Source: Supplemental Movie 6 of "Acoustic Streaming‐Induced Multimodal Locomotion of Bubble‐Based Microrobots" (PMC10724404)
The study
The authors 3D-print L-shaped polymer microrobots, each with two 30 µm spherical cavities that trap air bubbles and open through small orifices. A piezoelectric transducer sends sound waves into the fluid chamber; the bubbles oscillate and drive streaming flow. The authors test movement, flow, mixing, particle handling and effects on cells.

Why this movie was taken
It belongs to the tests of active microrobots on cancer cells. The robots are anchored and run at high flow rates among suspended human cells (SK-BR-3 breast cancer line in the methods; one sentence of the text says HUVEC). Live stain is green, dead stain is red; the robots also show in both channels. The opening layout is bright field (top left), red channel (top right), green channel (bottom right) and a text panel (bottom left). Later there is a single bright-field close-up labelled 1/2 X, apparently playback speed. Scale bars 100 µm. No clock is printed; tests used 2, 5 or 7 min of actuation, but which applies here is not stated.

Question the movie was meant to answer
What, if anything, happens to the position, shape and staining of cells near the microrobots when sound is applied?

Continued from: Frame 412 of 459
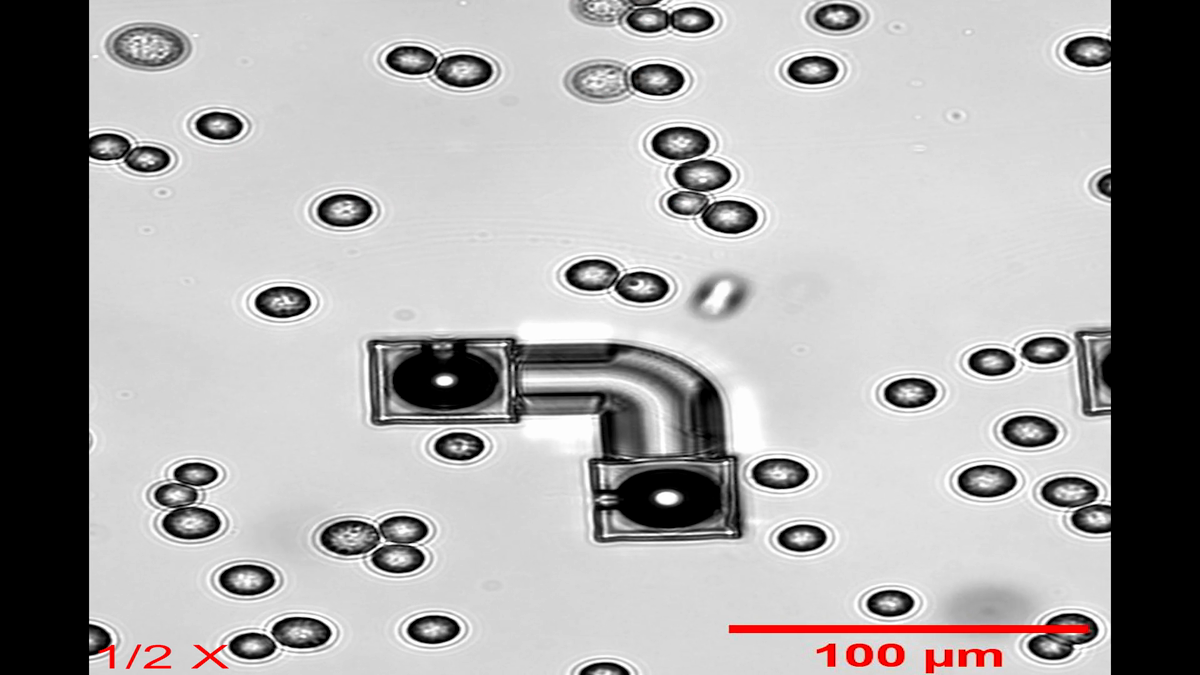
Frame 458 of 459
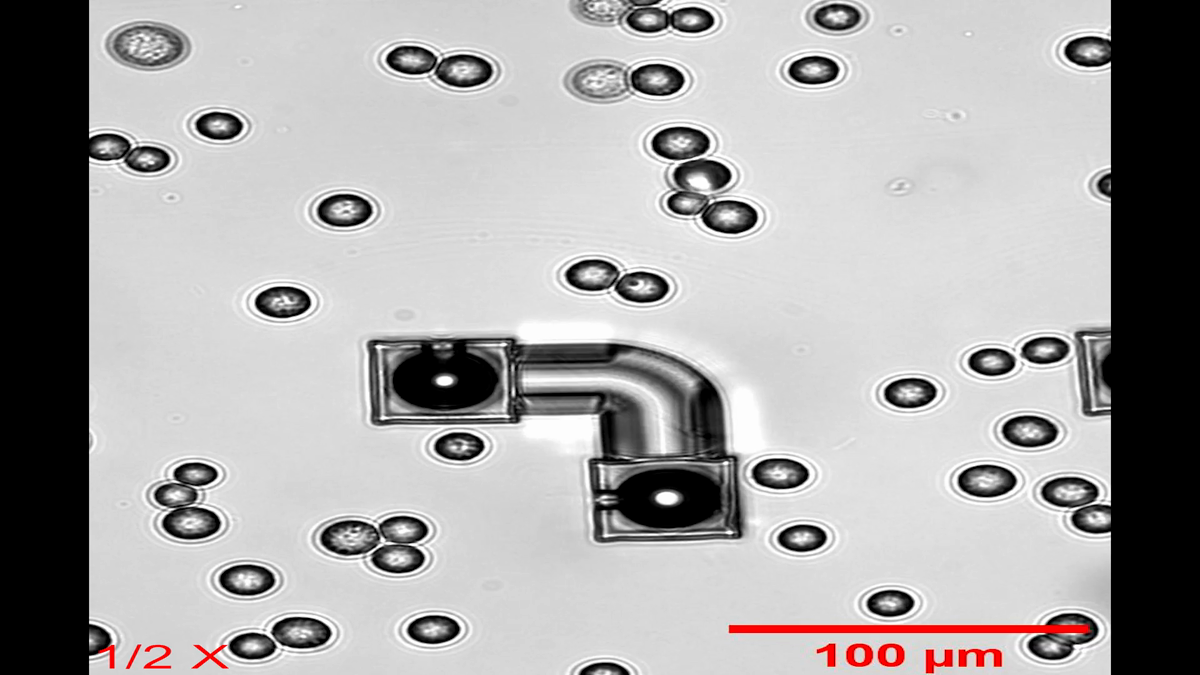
The driven bubble keeps what is probably one suspended cell orbiting beside the robot. The body streaks along the arm toward the left cavity, reappears well beyond that cavity's orifice, slows and rounds up, then turns back over the four-cell chain, about three quarters of a lap. Its fast leg repeats the earlier pass almost exactly, 31 recorded images later, with the same faint arc beside the cavity in the same image as the jet. That regularity strongly supports a steady vortex, although the body is again too fast to see over the cavity. The fast leg along the arm and the slow outer return fit streaming driven near the bubble and damped by viscosity farther out.

The body returns whole and bright-centred, so it has probably survived a second high-shear pass without gross rupture; a small leak would not show. The bright spot on the second chained cell is overlap with this body.

The defocused body beyond the lower cavity drifts out of view. The faint body keeps drifting away from the bend and comes partly into focus, perhaps debris, a cell remnant or an intact cell at another depth. A further defocused body drifts toward the lower cavity from the opposite side at about 4 µm per image, passing settled cells without moving them. The large pale cell still turns slowly, but no cell fades or breaks apart, so this close-up ends with clear transport and no demonstrated lysis.

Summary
Anchored robots stir a suspension of rounded cancer cells, reportedly SK-BR-3, probably because sound makes their trapped bubbles pulsate and drive local streaming. At frame 61 most cells hold the live stain, while a minority already carries the dead stain. By frame 111 a cell-poor gap opens at the central robot and about a dozen live-stained cells dock at a cavity of the lowest robot. Around frames 118-122 they are thrown out together, and some resettle nearby still live-stained. Movement is concentrated near robots; distant cells mostly stay put.

The close-up begins at frame 154 as a separate view. Two suspended bodies approach the bend and then part: one slides along the arm and is jetted out beyond the left orifice around frame 208, the other passes the lower cavity and drifts away. A third, fainter body is drawn in at the left cavity and probably emerges at the bend. Frames 216-369 hold a copy of frame 186, after which playback resumes almost where it stopped. The jetted body, probably a cell, repeats its loop about every 31 recorded images, makes a second fast pass around frames 420-422 and stays whole. Settled cells barely move; one large pale cell turns slowly in place.

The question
Partly answered. Position changes clearly: cells are cleared, held and expelled near robots (frames 61-153), and a probable cell recirculates (frames 154-215 and 370-458), although it is too fast to see over the cavity. No lasting change of shape is shown; the streaks are motion blur. Live stain moves with cell bodies, both stains fade slightly, probably from bleaching, and dead-stained cells show no field-wide rise. The close-up has no stain, and its circled cells were already pale at frame 154. Membrane lysis is therefore not demonstrated, though small leaks or earlier damage remain possible. A sound-off record and an untreated control are also missing from this movie, so attributing transport to sound is likely but indirect.

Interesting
1. A suspended body loops through a jet, covering nearly 100 µm in one recorded image, above or below settled cells that hardly move (frames 154-215 and 370-458), and returns whole. Height in the chamber, or weak adhesion, may determine a cell's exposure to shear, and stored plasma-membrane area [PMC8564416] may help a cell survive repeated passes. The contrast is clear; its cause is moderately certain. Fast imaging at several depths with flow-tracing beads, plus a membrane-impermeant dye and calcium reporter in tracked cells, could separate exposure, leakage and repair.

2. Pale, granular cells sit far from the robot, one touching a crisp-edged cell (frame 154 onward). The largest, about 21 µm against 15 µm for crisp cells, turns by some 65° over the shown images without growing. Individual cells may differ in fragility, or these may have died during handling. The persistence and turning are clear; the cause of the paleness is not. Imaging the same cells with dyes before, during and after sound, beside a sham control, would test this.

3. The dead-stained mass beside the lowest robot matches only a faint haze in bright field (frames 61-153), and the channels agree in time to about a frame. It may be DNA released from dead cells and caught on the robot; this is a low-confidence guess. DNase treatment could test it.

